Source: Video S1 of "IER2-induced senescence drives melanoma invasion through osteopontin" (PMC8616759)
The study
The authors switch on sustained expression of IER2, a gene normally induced only briefly by growth factors and stress, in mouse fibroblasts and in tumour cell lines, and examine what this does to the cells.

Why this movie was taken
It follows living NIH 3T3 mouse fibroblasts with and without IER2 induction. The cells carry mouse IER2 under the RheoSwitch system, which is turned on by the ligand RSL, and stably express histone H2B-GFP, which labels the nuclear DNA (green). Green fluorescence is overlaid on a greyscale transmitted-light image showing cell outlines. Two panels are separated by a thin vertical red line: left, DMSO (solvent control); right, RSL (IER2 induced). Inverted microscope; stated as 48 h of imaging with one frame every 5 min. The file has only 253 frames, fewer than that implies, so the real interval between the frames in this file is uncertain. No clock or scale bar is visible in the frames supplied.

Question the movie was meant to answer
Does sustained IER2 expression change how the fibroblasts look and behave over time, compared with the control?

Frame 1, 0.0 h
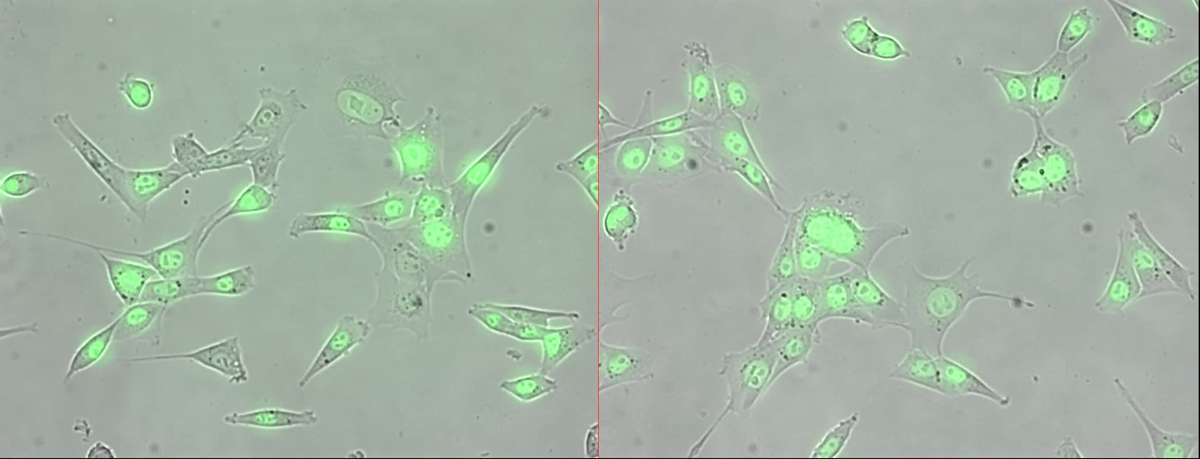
These NIH 3T3 fibroblasts are immortalised, adherent cells that normally crawl by pushing out actin-rich lamellipodia, gripping the substrate through integrin adhesions and pulling in the rear with actomyosin, pausing to round up and divide. In untransformed fibroblasts, growth factors or stress induce IER2 only briefly. Here RSL activates the RheoSwitch transcription factor to hold mouse IER2 on, testing whether prolonging a transient signal alters shape, movement, division or survival. H2B-GFP marks chromatin but does not report IER2 level, so induction has to be inferred from the treatment.

At the start, the two populations look alike: sparse, spread, and spindle-shaped or polygonal, in loose groups with plenty of free substrate. Many cells are polarised, with ruffled edges and thin trailing processes; one control cell drags a very long tail, probably a slowly retracting rear. Most nuclei are in interphase, their H2B signal interrupted by dark patches that are probably nucleoli, and I see no clear mitotic figures. A few compact, rounded cells may be poorly attached or recently divided. The RSL group already includes a very large cell whose H2B-labelled area is more than four times that of a typical nucleus and slightly notched, so it may be polyploid or already hold two overlapping nuclei; this early, it cannot be credited to IER2. Brightness varies between cells, probably reflecting unequal reporter expression and cell thickness.

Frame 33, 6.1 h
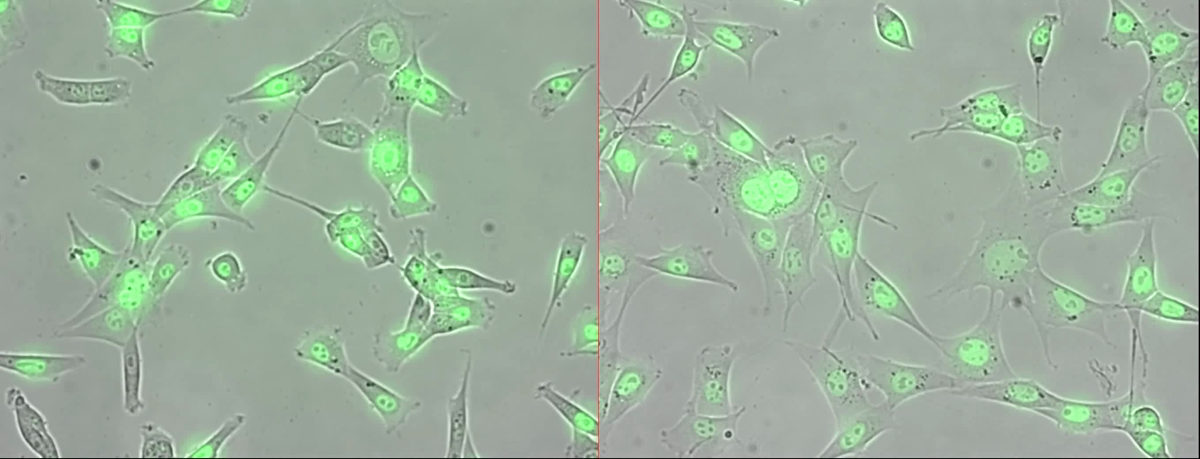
Both populations keep crawling, contacting neighbours and dividing. Control cells change partners repeatedly, stretch thin tails and alternate between compact and spread forms. A control cell in a tight cluster rounds up by about 2 h and appears as a closely apposed rounded pair an hour later, probably a division.

With RSL, the giant cell pulls in its margin and rounds by 1 h, leaving thin retraction fibres. It is still round at 2 h, begins to elongate by 2.7 h, and by 4 h shows two large, bright nuclei that remain side by side. While it is round its H2B stays evenly speckled across a nucleus-sized mass, with no plate, anaphase or furrow, so the likelier reading is that contraction stacked two nuclei that were already there and respreading separated them. A mitosis without cytokinesis is less likely, though thickness and overlap could hide chromosomes. Rounding in these cells is therefore not by itself evidence of mitosis. Its abnormal size predates the interval, and control cells also include large nuclei, so IER2 need not be the cause.

Several RSL cells now look broader and flatter, perhaps an early shift in adhesion or contractility, but the overlap with controls is large. IER2 protein and its downstream effects probably need hours to build up.

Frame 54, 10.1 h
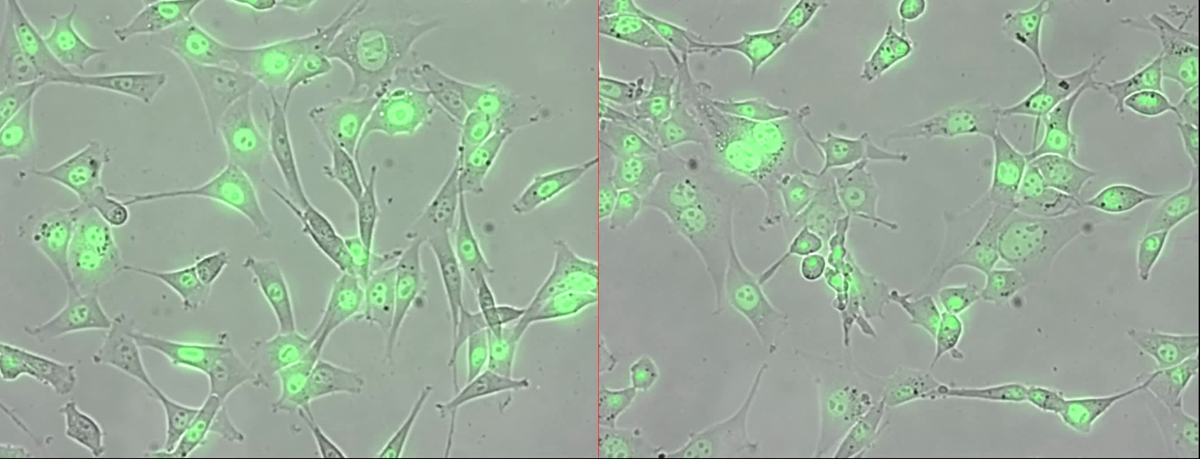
Both populations are still cycling, so about 10 h of RSL treatment has not visibly stopped division. In the control, a weakly labelled cell beside a large, bright-nucleated neighbour rounds by 6.9 h, becomes two round daughters by 7.4 h, and these respread and elongate by 9.5 h. Another follows the same course from 8.8 to 10.1 h. This is normal mitotic remodelling: adhesions are released and cortical tension rises, then both reverse after cytokinesis. The daughters fill gaps and align with neighbours.

RSL cells also round repeatedly, and some produce probable daughter pairs, but several bleb strongly. The central group has broken into rounded bodies and beaded processes by 10.1 h. Blebbing from high cortical contractility around cytokinesis could explain this, as could early apoptosis or detachment; without persistent fragmentation or clear chromatin condensation, I cannot choose.

The giant RSL cell keeps its two nuclei pressed together, strengthening the case for binucleation. Broad, flat cells persist but remain a minority.

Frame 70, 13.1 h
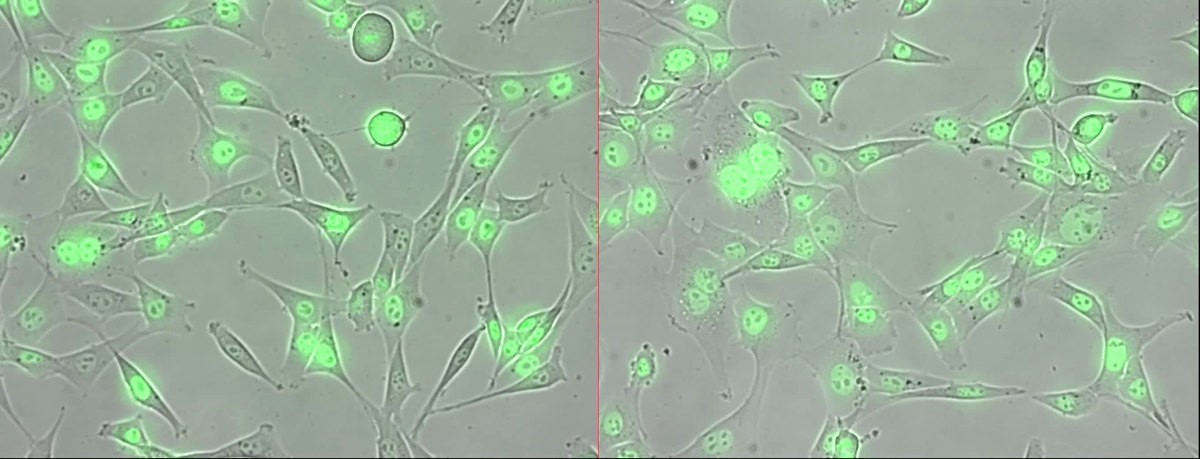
Both populations are still dividing, and the respreading of RSL cells narrows an earlier uncertainty. The central RSL group that had broken into rounded, beaded bodies spreads again between 11.0 and 12.2 h, so its blebbing was mostly reversible contraction, probably around division, rather than death. A separate small RSL cell stays shrunken and blebbed, possibly failing. Two control cells also bleb into balls at 11.0 h and flatten by 11.6 h, so blebbing alone is not an IER2 effect.

In the control, a teardrop-shaped cell becomes a round daughter pair by 11.0 h, which respreads within about an hour. Its neighbour has split, banded H2B at 11.6 h, consistent with anaphase, and yields two cells by 12.2 h.

Two very large control cells round up. One is flat with a big interphase nucleus at 10.1 h, but by 10.9 h its H2B has condensed into a compact central bar, like a metaphase plate, and that bar is still there at 13.1 h: a mitosis held before anaphase for more than two hours, as happens when chromosomes fail to satisfy the spindle checkpoint. With a probable binucleate cell also persisting among controls, the giant RSL binucleate cell looks more like pre-existing ploidy variation. Broad, flat cells now seem commoner with RSL, though spindle-shaped cells remain.

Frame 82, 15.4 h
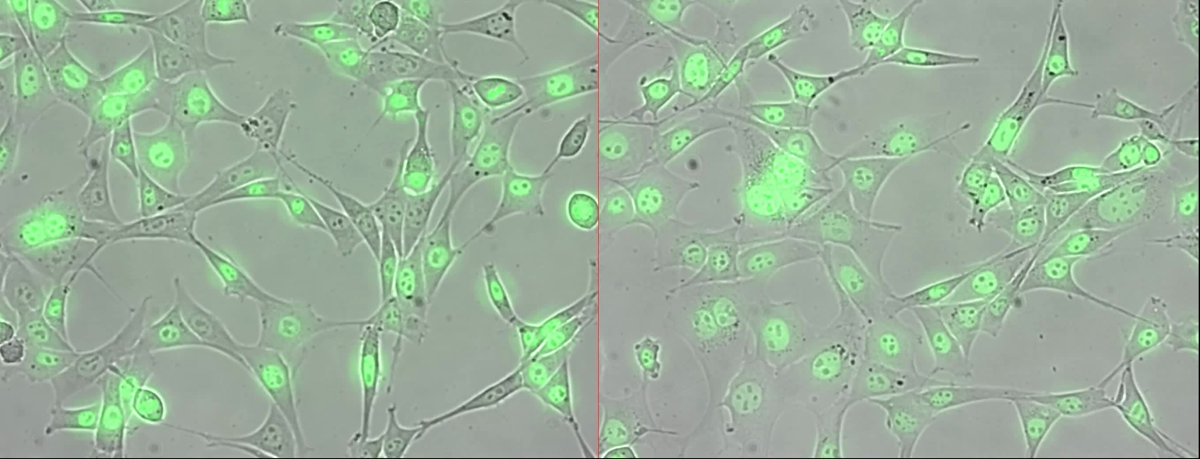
The two large rounded control cells now meet different fates. The brightly labelled one deforms at 13.9 h, is two cells by 14.1 h and is respreading by 14.7 h, so it completes cytokinesis. The other keeps its condensed bar of H2B to about 13.5 h, then the chromatin loosens and spreads through the cell without a clean anaphase. At 14.7 h it blebs violently and breaks into several bodies, more than one of them carrying H2B, and at 15.4 h a dark ball sits between flat, granular pieces. After more than three hours in mitosis, slippage out of the arrest with disordered, multi-way cytokinesis fits best; death of one or more pieces remains possible. Grossly abnormal mitosis therefore also occurs without IER2.

A third control cell rounds by 13.7 h, divides by 13.9 h and respreads. Elsewhere in the control, two close pairs, perhaps sisters, pull apart and crawl away as slim, polarised cells.

With RSL, one cell stays round from 13.5 h, shows a plate-like H2B band at 14.1 to 14.3 h and is two cells by 14.5 h, joined by a thin bridge that is still stretched at 14.7 h, so it completes mitosis. The shrunken RSL cell never respreads, strengthening the case that it is failing. The broad RSL cells stay flat and shift less than the control cells around them in the other culture, possibly reflecting stronger adhesion or weaker polarity, though spindle-shaped RSL cells persist.

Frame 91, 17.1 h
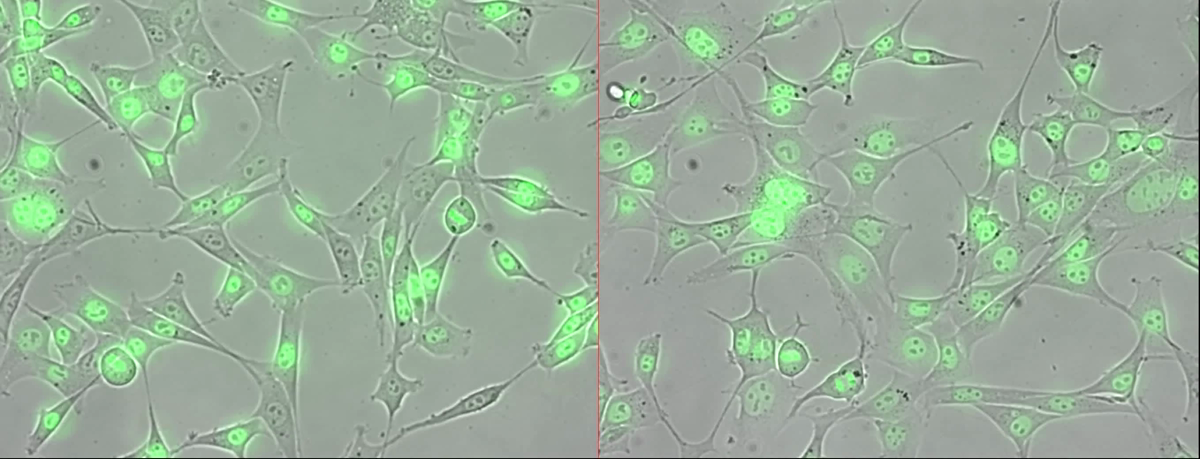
Control fibroblasts pass through a cluster of divisions. Three rounded cells, including a brightly labelled one at the panel's edge, become daughter pairs by 15.6 h. Next to the control binucleate cell, a cell with a large nucleus is flat at 15.6 h, round at 16.0 h, two cells by 16.4 h, and two slim daughters by 17.1 h. Rounding, cytokinesis and respreading therefore take under two hours, so adhesions and cortical tension switch quickly. The dark ball left by the failed control mitosis flattens between 16.2 and 17.1 h, and a flat granular cell next to it holds several small round nuclei, as expected if chromosomes were scattered into micronuclei; its pieces may have survived.

With RSL, one cell is round from 16.0 to 16.8 h, cleaves at 17.0 h with an H2B mass in each half, and at 17.1 h blebs so hard that one bulge turns highly refractile. This is a violent but real cytokinesis rather than death. Among the broad RSL cells, one retracts from about 16.6 h and is round at 17.1 h beside a spiky neighbour that holds two nuclei side by side, so flatness does not prevent rounding, and a second RSL cell besides the giant is probably binucleate.

The shrunken RSL cell I thought was failing now appears elongated and attached, so it has probably recovered. I still see fewer RSL divisions than control ones, but that rests on few cells and could be chance.

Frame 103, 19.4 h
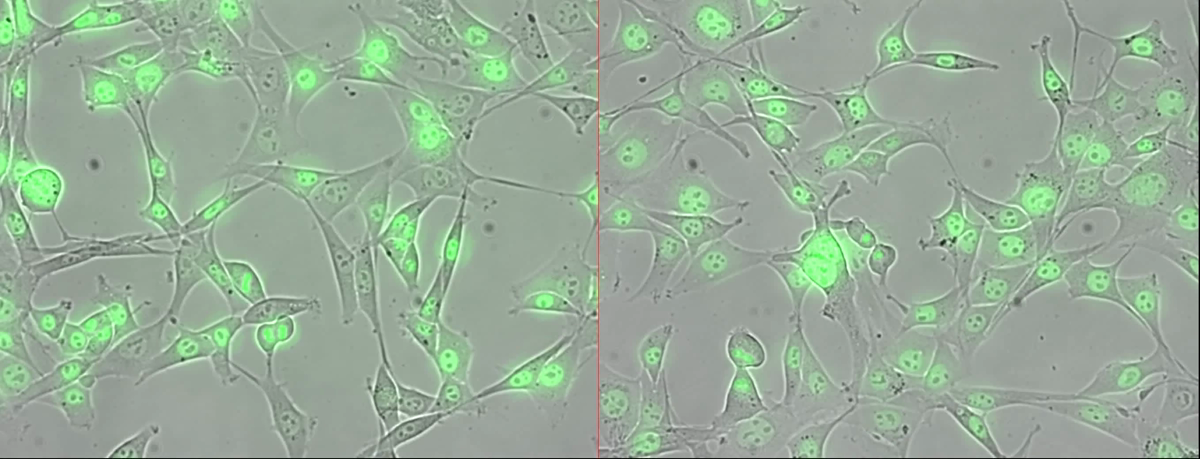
RSL-treated fibroblasts pass through a run of completed divisions, so about 19 h of treatment has not blocked mitosis, and the division shortfall I suspected earlier was probably chance. The refractile, blebbing cell has become two small respreading cells with intact nuclei by 17.5 h. The flat cell that had rounded beside the spiky neighbour is two bodies at 17.5 h and respreads within the next hour. The binucleate spiky neighbour then draws in: its two nuclei sit side by side to 18.5 h, their chromatin condenses together at 18.7 h, forms one broad metaphase-like plate at 19.0 h and is cleaved in two at 19.2 h. A binucleate cell can thus merge both chromosome sets on one spindle. Two more RSL cells, above and beside the giant cell, also round and become daughter pairs.

The giant RSL cell draws in its broad margin from about 18.3 h, leaving thick processes while its nuclei stay crowded together. Actomyosin contraction outpacing adhesion would explain this, perhaps as it approaches mitosis.

Controls keep pace. Two rounded cells are daughter pairs by 17.3 h and others divide after them, while the control binucleate cell crowds its two nuclei together by 18.7 h and rounds at 19.2 to 19.4 h, probably entering mitosis. Broad RSL cells remain common, so any IER2 effect looks more like altered spreading than arrest.

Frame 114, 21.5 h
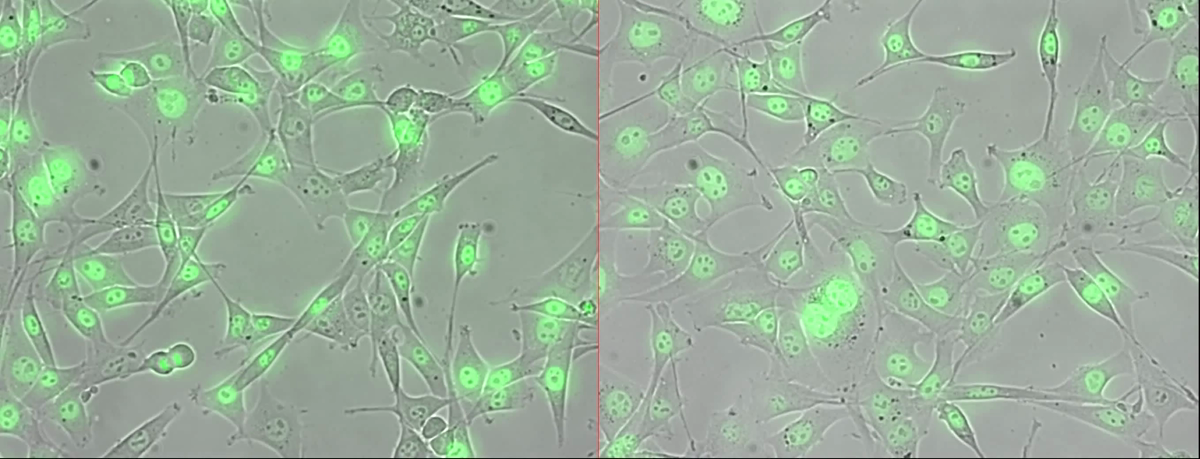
Abnormal and repaired mitoses now appear side by side. In the RSL culture, a flat cell with one very large nucleus condenses its chromatin from 19.8 h, is round with a broad, ragged H2B mass from 20.2 to 20.4 h, and at 20.6 h cleaves into three bodies, each holding its own H2B mass. All three respread by about 21 h. This is a tripolar division, which shares one set of chromosomes among three daughters and probably leaves them aneuploid; in 3T3 cells made tetraploid, loss of p53 function makes such divisions commoner (PMC3208627). The RSL daughters of the binucleate cell also respread, and the upper one rebuilds a broad, lobed nucleus. Another RSL cell shows a clean plate at 20.8 h and is two cells at 21.0 h, so ordinary mitosis continues too.

In the control, the rounded binucleate cell stays round to 19.8 h, furrows at 20.0 h and is two bodies at 20.2 h. By 21.5 h each has one large nucleus, with a sharp boundary between them, so this cell resolved its double nucleus through one bipolar division. Another control cell goes from flat at 21.1 h to paired round bodies with separated H2B masses at 21.5 h, a fast but ordinary passage. A tight control cluster meanwhile disperses into separate crawlers.

The giant RSL cell respreads without rounding, weakening my suggestion that it was approaching mitosis. Its crowded nuclei look lobed, perhaps more than two. Many RSL cells remain broad and shift little, while controls stay slimmer and more mobile.

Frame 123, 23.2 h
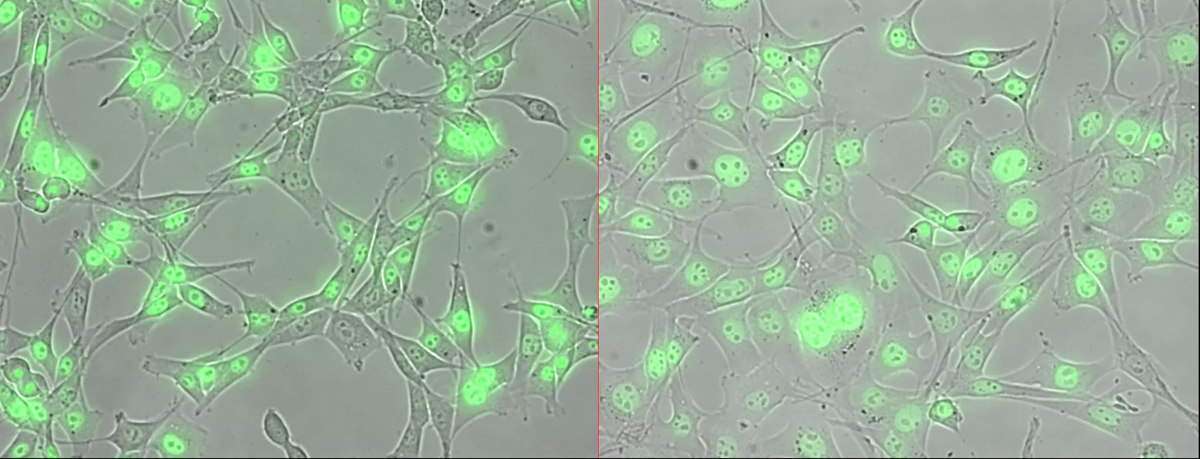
Control fibroblasts are still crawling and dividing quickly, and they increasingly line up in strands around bare gaps, while RSL cells stay broad and more evenly spaced. Directional crawling along neighbours could build such strands; stronger spreading or weaker polarity with RSL would oppose it, though local density could also contribute. Over this part of the movie control nuclei shift further between frames than RSL nuclei, by more than half again, so the RSL cells do seem less mobile as well as broader.

Below the large-nucleated control sisters, which remain side by side with a boundary between them, an elongated cell retracts from 22.5 h, is round by 22.9 h and is two round daughters by 23.2 h. The earlier telophase pair separates and respreads by about 22.5 h. Less than an hour from retraction to cleavage is ordinary for a cultured fibroblast.

With RSL, a cell right of centre rounds by 22.5 h, stays round to 22.9 h and appears as two bodies at 23.0 h, probably a completed division. Daughters of the tripolar division lie flat with coarse, irregular nuclei. A slender RSL cell draws in its long ends and becomes multipolar without dividing, fitting lost bipolarity, though one cell proves little. The giant cell stays flat with its nuclei crowded.

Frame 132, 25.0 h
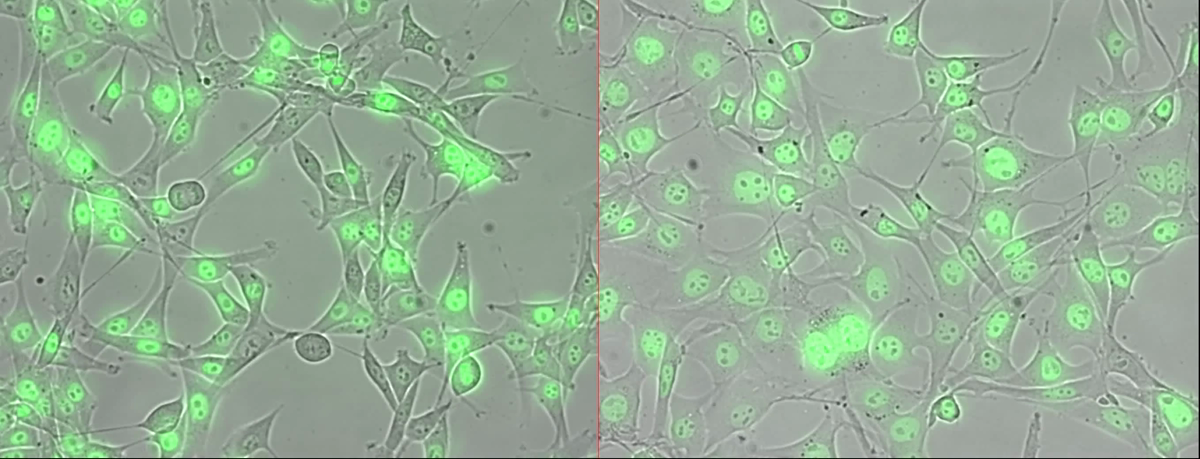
Control fibroblasts enter another burst of division while the strands they form keep breaking and re-forming, so the strands are passing arrangements of motile cells. The round daughters below the large-nucleated sisters flatten by 24.4 h, confirming that they completed division. Beside them, a weakly labelled cell is round by 24.8 h with a plate-like central band, consistent with metaphase, and is waisted by 25.0 h as cytokinesis begins. Its furrow forms within one labelled step, probably through an actomyosin ring. Two other controls, one brightly and one weakly labelled, are newly rounded at 25.0 h, and a closely apposed round pair in the upper strand is probably another division.

With RSL, a spindle-shaped cell near the upper edge shortens after 24.4 h and is round by 25.0 h, probably entering mitosis. Most of its neighbours stay broad and change position less than controls. The giant cell remains attached with its nuclei crowded, and one small cell near the lower edge stays rounded throughout, its fate unclear. More controls are rounded now, but one short burst cannot establish a difference in division rate.

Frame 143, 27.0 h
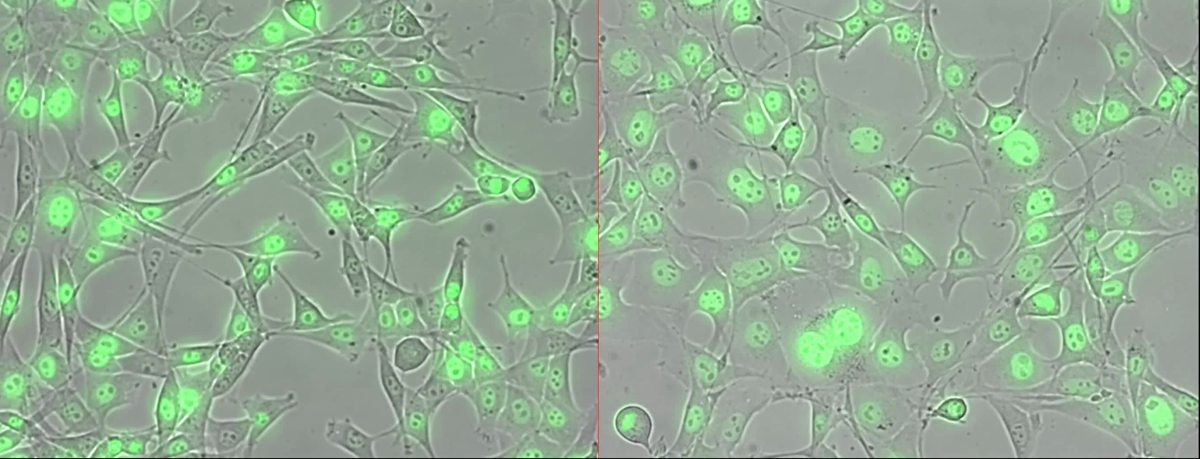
Both cultures continue to divide, and the RSL cells now show a matching run, so the control burst at 25 h was probably timing rather than IER2 slowing the cycle. The waisted control cell is a blebbing pair at 25.3 h and flat by 25.7 h, showing that blebbing at cytokinesis also occurs without IER2. Three other controls become paired bodies by 25.3 h. A bright one rounds by 26.7 h and is two by 27.0 h, with compact H2B in each half. Two large-nucleated controls, apparently the earlier sisters, crawl apart, supporting completed cytokinesis.

With RSL, two cells near the upper edge divide by about 25.9 h. Another shows a metaphase-like H2B band at 26.3 h and is two bodies by 26.7 h. A large RSL cell near the lower corner rounds by 26.3 h and is still round at 27.0 h, perhaps in a slower mitosis.

Between divisions, the RSL cells stay broad or star-shaped while controls return to slim, aligned forms, so the difference still looks like one of spreading and polarity.

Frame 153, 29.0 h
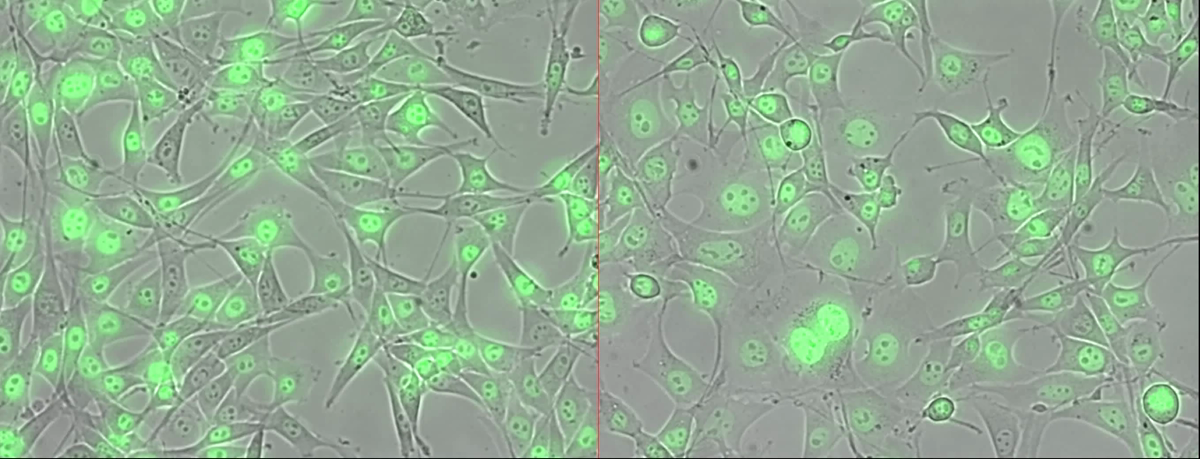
RSL-treated fibroblasts go through a burst of divisions, strengthening the view that sustained IER2 has not stopped the cycle, but not all of them are clean. The large round RSL cell at the lower corner is two bodies by 27.6 h and flattens by 28.0 h, so its mitosis was completed, after more than an hour spent round. On the right, three others round and divide by 28.0 h. One of these, a large-nucleated cell, shows an H2B plate at 27.6 h, then cleaves at 27.8 h into three round bodies; the two smaller ones seem to rejoin by 28.2 h, and the cell they form respreads with two small nuclei or a deeply lobed one. A partly failed, three-way cytokinesis would explain that. A cell nearer the centre shows an H2B band at 28.4 h, consistent with metaphase, before splitting cleanly by 28.6 h. A large-nucleated RSL cell at the far edge has rounded by 29.0 h, probably entering mitosis. The giant cell stays flat with its nuclei crowded.

In the control, a brightly labelled cell rounds against a large-nucleated neighbour by 27.4 h and is two by 28.0 h. Its daughters respread on either side of that nucleus, so crowding does not block division.

Controls now form a denser mesh of slim, overlapping cells, whereas many RSL cells stay broad. Crowding could itself sharpen this shape difference.

